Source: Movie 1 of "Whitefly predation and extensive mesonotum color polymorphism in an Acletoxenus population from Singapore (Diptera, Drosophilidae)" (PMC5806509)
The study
The authors examine a population of Acletoxenus, a small genus of drosophilid flies associated with whiteflies, found on chilli plants (Capsicum annuum) in Singapore. They study its identity, larval morphology, behaviour, life cycle and parasitoids. The flies are called Acletoxenus cf. indicus because the species is uncertain.

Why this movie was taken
It is part of the behavioural observations of the larvae. For the ex-situ observations, individuals were placed on whitefly-infested leaves under a dissection microscope and filmed with a Canon LEGRIA HF S30 video camera; this clip appears to be one of these. Single panel, ordinary colour video, with no fluorescent marker, genetic modification or drug treatment. Printed text names the fly larva and the whitefly Aleurotrachelus trachoides, without pointing to either, and gives the playback as 2x speed. The paper describes third-instar larvae as greenish, 3–4 mm long and 1 mm wide; the instar filmed is not stated. No clock or scale bar is visible in the two frames supplied, which are darkened, apparently by fades.

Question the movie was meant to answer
How does an Acletoxenus larva move and behave on a leaf carrying whiteflies, and what, if anything, does it do when it meets one?

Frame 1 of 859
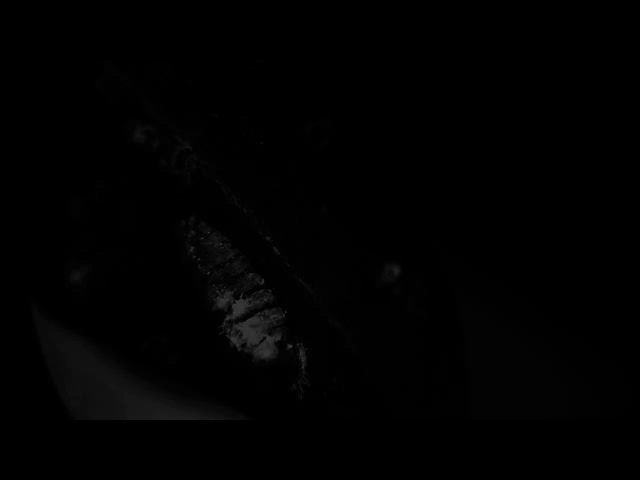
The system is a predator and its sedentary prey on a chilli leaf: an *Acletoxenus* larva among immature whiteflies, *Aleurotrachelus trachoides*. Whitefly nymphs settle, push their stylets into the phloem and secrete wax, so they cannot readily flee. A drosophilid larva is legless. In fly larvae generally, body-wall muscles squeeze a fluid-filled body in waves along the segments, while the mouth hooks grip the surface or food. Known *Acletoxenus* larvae prey on whiteflies, and they probably find them by touch and chemical cues at close range, since fly larvae have only simple light-sensing organs.

Here the larva lies beside and roughly parallel to what is probably a leaf vein, its segments marked by deep transverse folds that let the cuticle shorten and stretch. Dense pale, tufted material covers the broader half and thins toward the tapered end. It is probably whitefly wax stuck to the cuticle, which could camouflage or shield the larva, though this frame cannot show its origin or function. The tapered end carries a few small points, which could be posterior spiracles, while the broad end lies against a pale filamentous strand that may be a whitefly's wax. The broad end may therefore be the head, but no mouthparts are resolved. Small pale bodies scattered nearby are probably other whiteflies. One frame cannot show whether the larva is crawling, searching, feeding or resting, so the movie must test how it advances and responds on contact.

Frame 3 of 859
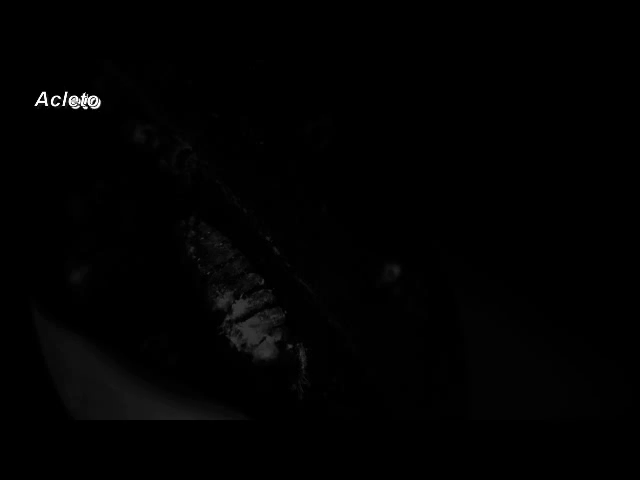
The larva shows no movement over these two frames: its segment folds, the wax-like tufts on its broader half and the small bright points on its tapered end all keep the same positions, and the neighbouring pale bodies, probably whiteflies, stay where they were. The only clear change is the title being added.

This does not yet mean that the larva is resting. In *Drosophila* larvae, one crawling wave takes roughly a second, and two frames at any ordinary video rate cover only a small part of that, even at 2x playback. A larva pausing between waves, feeding with its head tucked down or sitting still would all look the same here. The whiteflies' stillness fits attached nymphs, but is equally weak evidence over so short a time. Which end is the head, and whether the larva responds to prey, remain open.

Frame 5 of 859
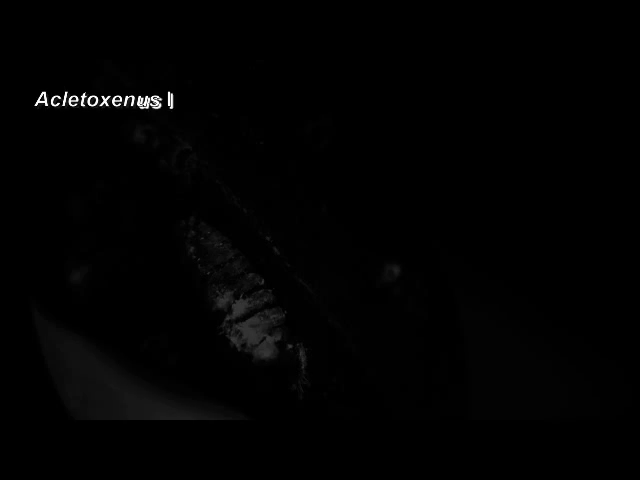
The larva still holds its posture: the segment folds, the bright points on the tapered end and the wax-like tufts on the broader half all keep their places, with no contraction passing along the body. The loose filamentous strand beside the broad end, probably more wax, also stays put, so nothing shows the larva pulling or pushing on it. The nearby pale bodies, probably whiteflies, have not shifted either.

Five frames are still only a fraction of a second at ordinary video rates, so slow crawling, feeding or a pause between waves would look the same. The picture behind the growing title may also be a held still, in which case even a fast lunge or recoil is not ruled out. Internal movements, such as mouth-hook strokes or gut pumping, could go unseen in so dim a picture. The larva's heading and its response to prey remain open.

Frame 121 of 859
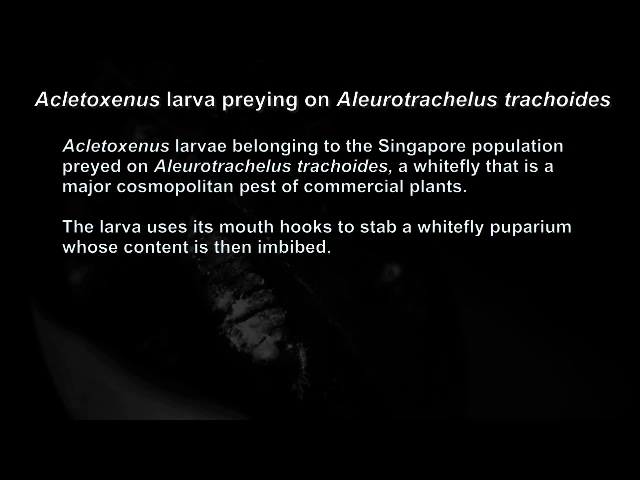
The larva shows no behaviour over this stretch: its folds, tufts and the loose wax-like strand hold exactly the same places, as do the neighbouring pale bodies. About 116 frames is roughly four seconds at ordinary video rates, or eight of real time at 2x, so a crawling larva should have passed several contraction waves. Since even the loose strand never stirs, this is probably a still held behind the title; if so, the immobility I weighed in earlier notes says nothing about resting or feeding.

The authors' caption states that the larva stabs a whitefly puparium with its mouth hooks and imbibes the contents, which is not yet visible here. The puparium is the whitefly's last immature stage, fixed to the leaf, so a slow, legless predator need not chase it. In fly larvae generally, muscles drive the hooks and a pharyngeal pump draws in fluid. Piercing, then rhythmic head movement and a collapsing puparium, would support the claim.

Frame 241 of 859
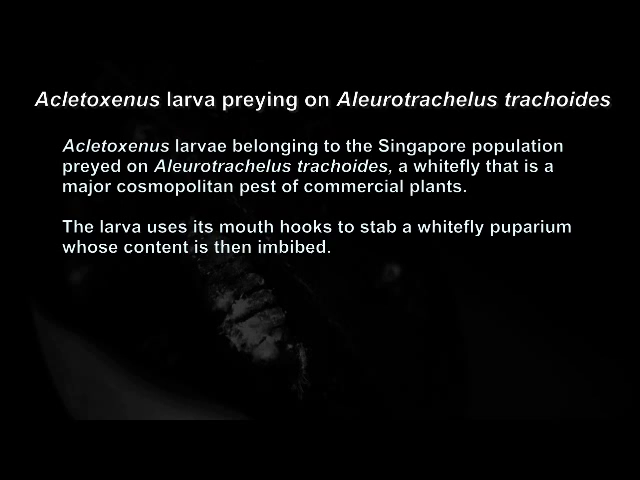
The larva again shows no behaviour: its segment folds, the wax-like tufts on its broader half and the loose strand beside it are unchanged, and the pale bodies nearby, probably whiteflies, have not moved. Another 120 frames is about four seconds at ordinary video rates. A living fly larva, even one resting or feeding in place, would probably have shifted its folds slightly over that time through body-wall tone, gut movements or head strokes, and would have stirred the strand. This strengthens the reading of a still held behind the caption, so it carries no information about the larva's activity.

The stabbing and imbibing therefore remain the authors' statement, not something seen here. Which end bears the mouth hooks, and whether any neighbouring whitefly is a puparium within reach, must wait for live footage.

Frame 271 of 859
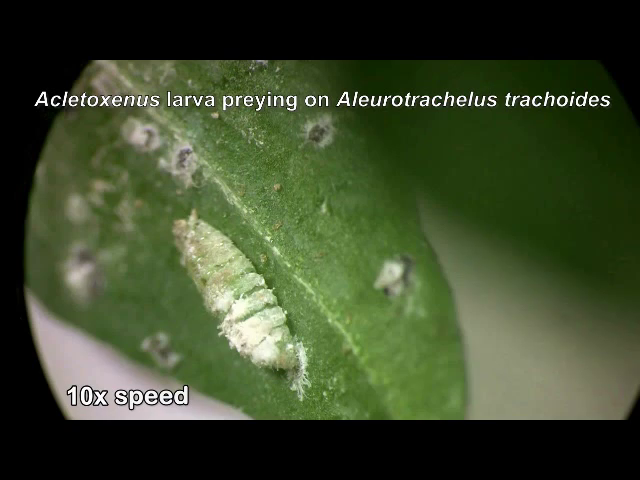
The larva is probably positioned to feed: its broad, wax-covered end touches what looks like a whitefly with a white, filamentous wax fringe, the strand seen dimly before. With the scene now lit, the contact makes the broad end the likelier head, and the small projections at the tapered end could be posterior spiracles, but no mouth hooks are visible to settle it.

The exposed cuticle is greenish, as the paper describes for third instars, and together with the stuck wax could help the larva blend into an infested leaf. The other whiteflies lie scattered and separate, several with dark bodies inside white wax, as expected of sedentary late nymphs or puparia.

Neither the larva's folds nor the fringe has shifted, so feeding is not yet shown. This section is marked 10x, so live footage should quickly reveal head strokes, prey movement or collapse.

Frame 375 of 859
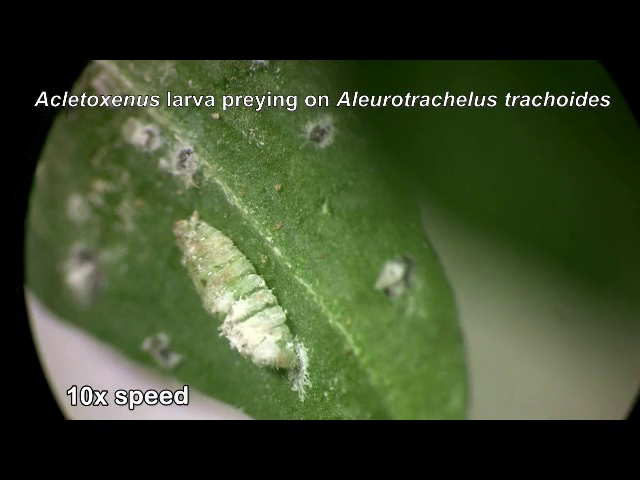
The larva stays in place with its broad end pressed against the probable whitefly, as expected if it is feeding on fixed prey. At 10x and ordinary video rates, this interval covers roughly 35 to 40 seconds of real time. *Drosophila* larvae could pass many crawling waves in that time, yet this larva makes no net advance and its contact with the white wax fringe never breaks. The folds and tapered end differ only slightly, too little to identify a contraction wave or feeding rhythm.

A larva drinking through a puncture would not need to crawl. Its head could stay anchored by the mouth hooks while the pharyngeal pump worked inside, largely hidden by the wax and the body. However, a larva resting against its prey would look much the same. The fringe keeps its outline and is not dragged, and the whitefly's body is too hidden to show whether it is emptying. Prolonged contact therefore supports feeding without demonstrating stabbing or ingestion.

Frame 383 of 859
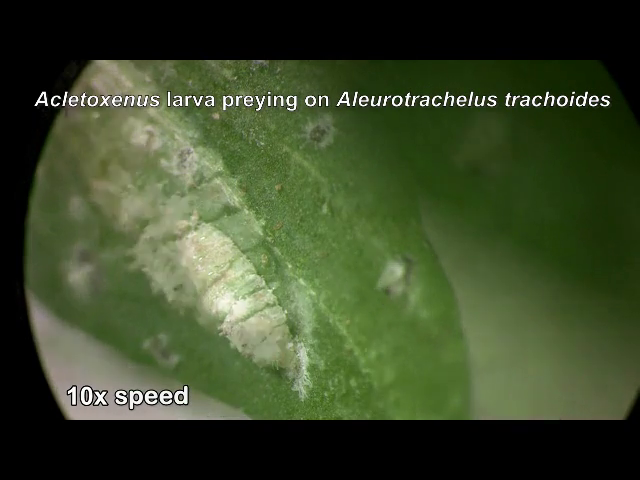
The larva keeps its feeding-like posture to the end of this shot: its folds, the paired projections at the tapered end and the contact between its broad end and the whitefly's wax fringe all hold their places. The pale, ragged mass that seems to spread around the larva is not wax being secreted, fluid leaking or a second animal arriving. It is a larger view of a larva, with a wax-like margin and deep green folds, fading in over the first, so the apparent growth and the fading whiteflies are a change of shot, not biology.

The first shot therefore ends without showing a stab, a head stroke or an emptied whitefly, and feeding remains an inference from sustained contact. The incoming larva may be the same individual seen closer, but the blend does not establish that. Once it clears, the closer view could show whether the head works rhythmically against the prey, as pumping or repeated hook strokes would predict.

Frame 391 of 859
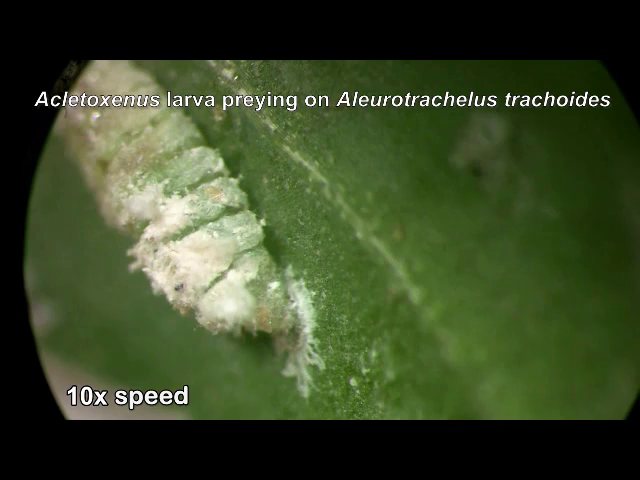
The larva is now seen at closer range with its front end, probably the head, pressed against the whitefly's white filamentous fringe. The matching contact and body angle make it likely that this is the same larva on the same prey. The dissolve between shots spans these frames, so no larval movement can be read from them, and none of the closer larva's folds or tufts clearly shifts as it clears.

The body narrows sharply where it meets the prey, which strengthens the reading of this end as the head: a fly larva's small front segments can tuck down and bring the mouth hooks to bear, hidden from above. The brownish material between this tip and the fringe may be part of the whitefly.

The wax lies in uneven clumps with dark specks, leaving greenish cuticle bare along the flank. That patchiness fits material picked up from prey better than an even secretion, though rubbing could also bare the flank. Piercing and sucking are still not visible.

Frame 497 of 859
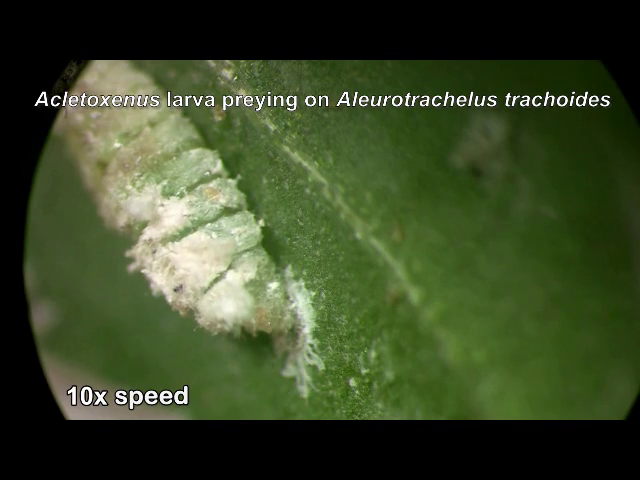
The larva remains anchored at the whitefly, its head probably still buried beside the wax fringe, while the body behind makes only small adjustments. At 10x and ordinary video rates, this interval spans about 35 to 40 seconds of real time, yet no contraction wave carries the larva forward and it does not withdraw. The mid-body folds and flank shift very slightly, and a glint on the segments farther back changes place early on, as slight changes in muscle tone or internal fluid pressure could cause. They form no clear rhythm.

This fits sustained feeding better than searching, but a resting larva could look similar. Feeding *Drosophila* larvae can make several mouth-hook strokes per second. Successive frames at 10x are probably a third of a second or more apart, so strokes that fast would be blurred or missed here even if the head were exposed. The fringe is neither tugged nor collapsed, and the whitefly's body stays hidden, so ingestion remains unproven.

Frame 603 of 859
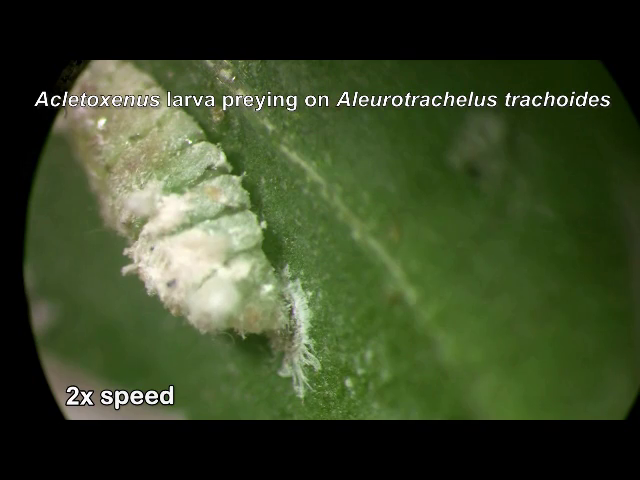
The larva now hauls on the whitefly in repeated pulls, the best sign so far of active work on the prey rather than rest. After a brief still period its wax-covered front segments draw back and the crease between them closes, then they ease forward and the crease reopens; this happens three times. At ordinary video rates the first pull builds over about seven seconds of real time, and the second peaks about seven seconds after it. The third, after playback slows to 2x, is roughly half as large and comes and goes within two to three seconds. A fourth is starting as the interval ends. The spacing is irregular, and no crawling wave advances the body.

With each pull the wax fringe and the leaf beneath it shift together toward the larva by a few hundredths of the fringe's length, then slide back on release, while leaf farther along the vein moves less. The larva therefore has a grip, and the whitefly is fixed firmly enough to pass the force to the leaf. Longitudinal body-wall muscles probably shorten the front while the mouth hooks hold. These pulls are much slower than the mouth-hook strokes of feeding *Drosophila* larvae and may serve to loosen the prey or drive the hooks in. No fluid or hook is visible, so the authors' stabbing and imbibing are supported but not seen.

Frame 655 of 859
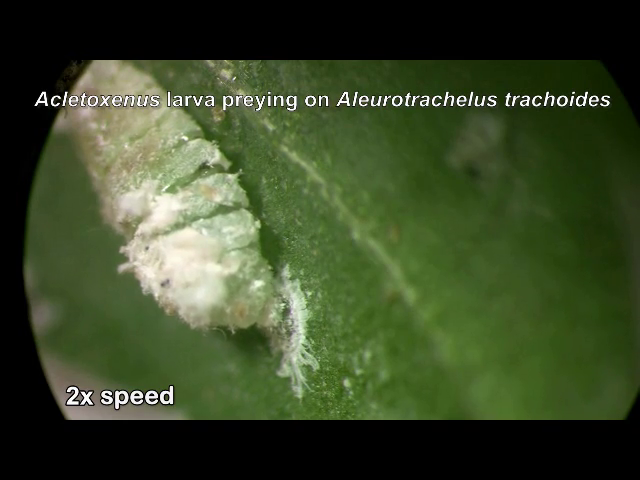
The larva pulls on the whitefly again and this time does not let go. Over roughly four seconds of real time at ordinary video rates, its wax-covered front segments draw steadily back, reaching about as far as in the largest earlier pull. The crease between them closes within about the first second and stays shut, and the segments just behind follow later, so this is a sustained shortening rather than a crawling wave.

The wax fringe and the leaf under it are drawn a little farther toward the larva and held there, while leaf farther away moves less. The whitefly's attachment is thus still bearing the load, and the leaf and the larva's body are probably stretched against each other. Longitudinal body-wall muscles probably provide the force and embedded mouth hooks the grip, though sticky saliva or wax could help. A steady haul would test or weaken the prey's hold on the leaf more than it would help drinking. The retreat exposes more of the brownish, narrow material between larva and fringe, which could be the whitefly's body or the larva's own head region. No hooks, fluid or prey collapse are visible.

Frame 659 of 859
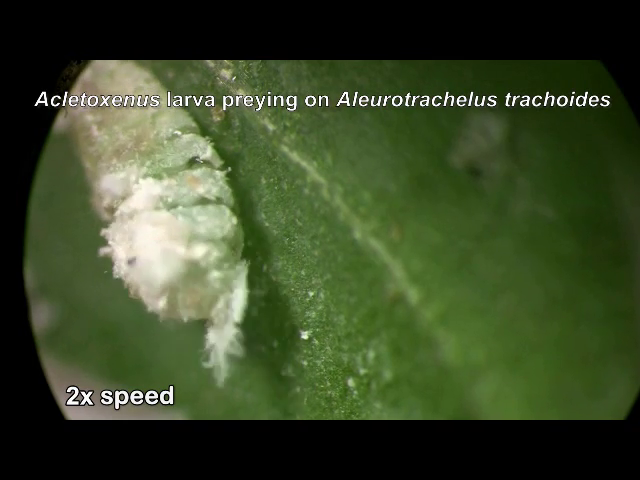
The larva wrenches its prey off the leaf. Its front segments swing sideways and pull back, and the whitefly's wax fringe travels with them as one piece, turning to a narrower, more edge-on view. Bare leaf with a small white speck, perhaps left-behind wax, is exposed where the fringe lay. The move takes about a third of a second of real time or less at ordinary video rates, and blurs the fringe.

As the prey comes free, the leaf around it springs back most of the way it had been drawn, while the larva recoils rearward: even the segments farther back shift, about half as far as those nearer the front. Leaf and larva moving apart at the same instant shows that the pull had been stretching both and that the attachment broke under load. Stronger contraction of the body-wall muscles on one side probably bends the front, while mouth hooks lodged in the whitefly transmit the pull. Sticky wax or saliva could also hold it, since no hooks are visible. The preceding pulls may have weakened the attachment. Lifting the prey could give better access to its contents, but drinking or emptying remains unseen.

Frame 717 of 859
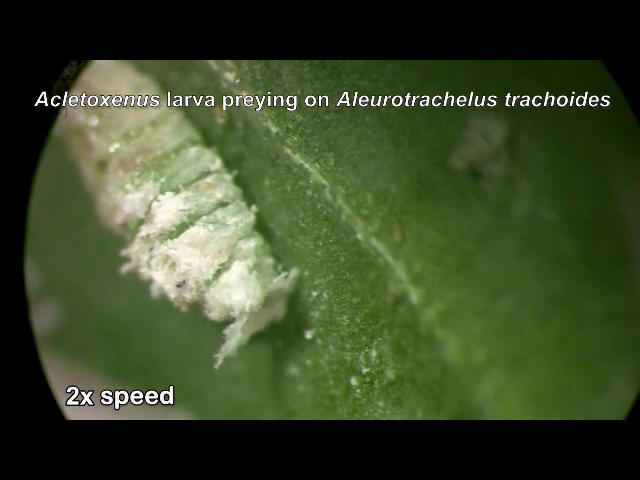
The larva keeps hold of the detached whitefly and turns it at its head end. Over roughly the first second and a half of real time, the wax-fringed prey rotates from a blurred strip to a thin edge, then tilts while the larva's body stays bunched. The front segments next swing toward the vein and lengthen, and the prey follows and shows a broad, pale brownish face. It then tips one way and partly back as the wax-covered front lobe bulges against it.

Circular or oblique muscles probably squeeze fluid forward to extend the front after the shortening, while side-to-side differences in contraction steer it. The prey moving as one piece with the head, clear of the leaf, favours a firm grip by the mouth hooks, though they remain hidden. Turning it may bring fresh tissue within reach. Its thin profile could mean it is being emptied, but whitefly puparia are naturally flat, and no fluid is seen passing.

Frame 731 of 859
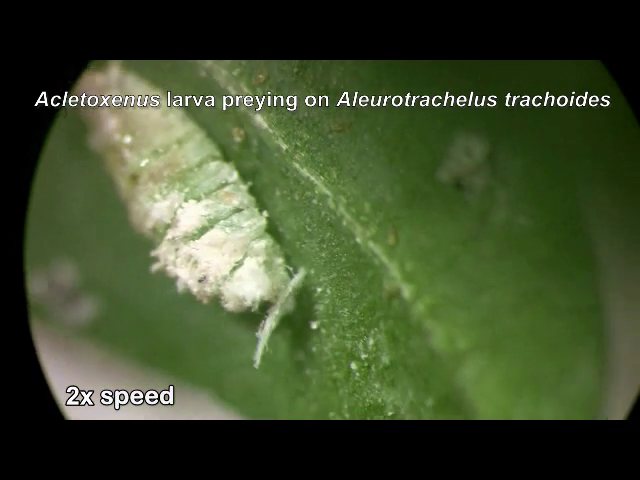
The larva flips the detached whitefly with its head while the rest of its body stays almost still. The prey first keeps its broad, pale face in view, then within about a third of a second of real time, at ordinary video rates, swings edge-on as a thin, wax-fringed blade. It stays that way for roughly the next half second, tilting back only slightly at the end. The wax-covered front lobe and the folds behind it barely change shape, and the larva's apparent approach to the vein is the camera zooming out.

Such a quick pivot with so little body movement points to muscles moving the small head segments or the mouth hooks, rather than the whole-front bending that tore the prey loose. The flip briefly exposes brownish material between lobe and prey, which could be the head itself or whitefly tissue. The prey stays attached at this narrow contact, which favours a hooked grip, though sticky saliva or wax could help. Turning may reposition the feeding site, but no sucking or progressive collapse is visible.

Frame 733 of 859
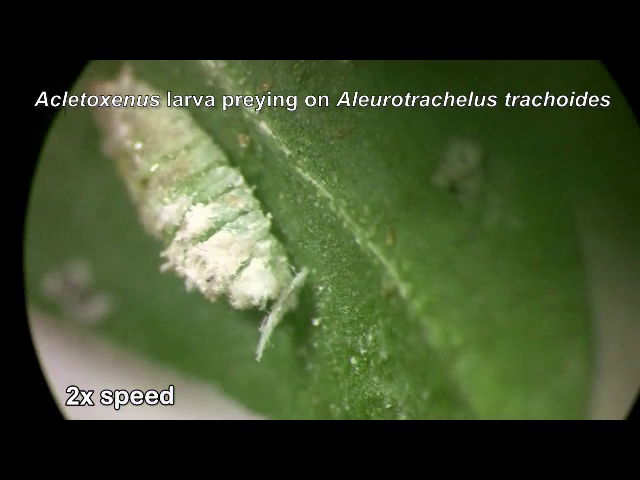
The larva simply holds the detached whitefly edge-on at its head, with no new stroke or turn over this interval, about 0.15 s of real time at ordinary video rates. Its front lobe, wax clumps and segment folds keep the same arrangement, and the prey keeps its angle to the head. The larva's apparent shrinking and shift along the vein come from the continuing zoom-out, which brings more of its tapered hind body into view.

Holding prey clear of the leaf without visible effort fits a steady grip, probably by lodged mouth hooks, with sticky wax or saliva as possible help. The pharyngeal pump could be drawing fluid during such a pause, but it lies inside the hidden head, and this interval is too short to show the prey thinning. Drinking therefore remains neither supported nor weakened.

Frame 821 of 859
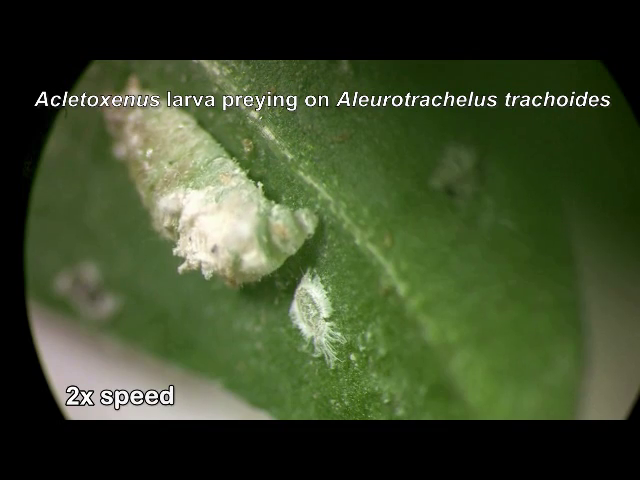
The larva discards its prey and turns away, as expected at the end of a meal. About a second of real time into the interval it swings the whitefly down in a quick flip, back onto the leaf and the same way up as before it was torn loose. It stays beside it for another second or so. Its narrow front segments then stretch out from under the wax-covered lobe, peel off the prey and swing toward the vein over roughly three seconds, while the whitefly stays where it was left.

Body-wall muscles probably squeeze fluid forward to extend these segments, while one-sided contraction bends them, as in *Drosophila* head sweeps (PMC3156121). The tail end does not advance, so this is a head sweep rather than crawling. It may be a search for new prey: the caption to the authors' second clip says larvae swing the raised front end from side to side and stab prey that they touch. The slender front confirms that the head had been tucked beneath the broad end, and its brownish patch may explain some of the brownish material I noted at the contact.

The discarded whitefly looks flat and pale-centred, unlike the dark-bodied neighbours. That suggests a drained husk, but paleness is a weak test, because the puparium dislodged in that second clip stays dark. Fluid uptake itself was never visible.

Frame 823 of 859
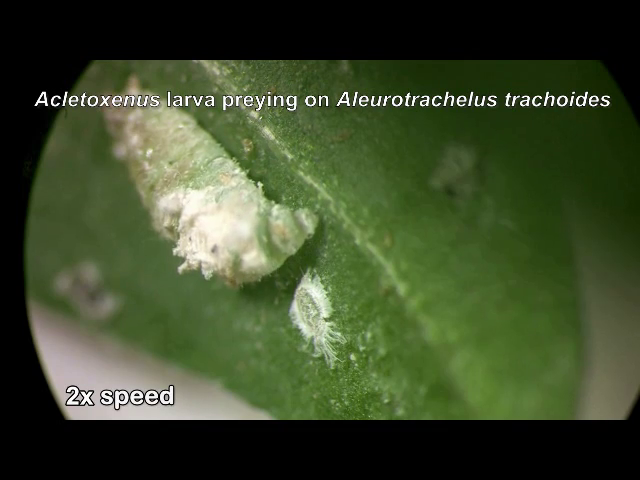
The larva holds its head end bent toward the vein, clear of the discarded whitefly, with no further sweep, stroke or return to the prey. Its narrow front segments, wax clumps and folds keep their places, and the whitefly lies as it was left. This covers only about 0.15 s of real time at ordinary video rates, far less than the roughly three-second head swing, so it could be a brief pause within the sweep, or a held frame near the end of the clip.

The bent posture is probably kept by sustained one-sided tension in the body-wall muscles acting against the body fluid. The interval is too short to show whether the larva will crawl off, search for another whitefly or rest, and it adds nothing on whether the discarded prey was drained.

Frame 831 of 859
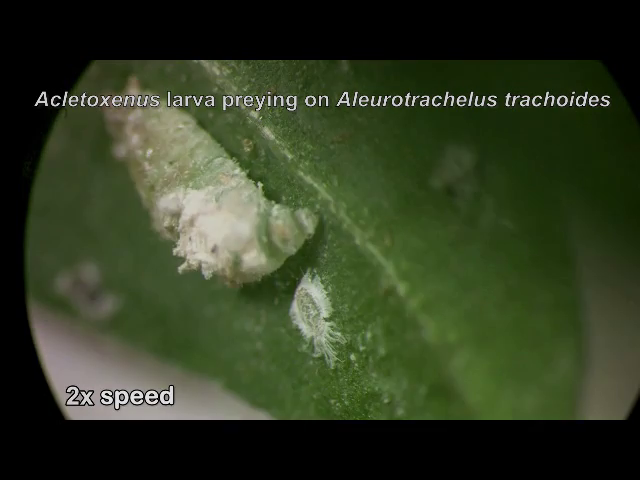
The larva shows no new behaviour: its head end stays bent toward the vein, its front segments and wax clumps keep their arrangement, and the discarded whitefly lies untouched. The scene only darkens evenly as the clip fades out. Eight frames would be about half a second of real time at ordinary video rates, and the lack of even a slight shift in the folds makes a held final frame likelier than a pause in the head sweep. The stillness therefore does not show that the larva is resting or sated.

The discarded whitefly's centre is mottled and close to the leaf in tone within its wax fringe. That would fit the leaf showing through an emptied, translucent skin, but a pale, thin-bodied whitefly could look similar before being eaten, and most of its body was hidden under the larva until it was put down. The movie thus ends with the prey detached, handled and abandoned, while drinking remains an inference and the larva's next move unknown.

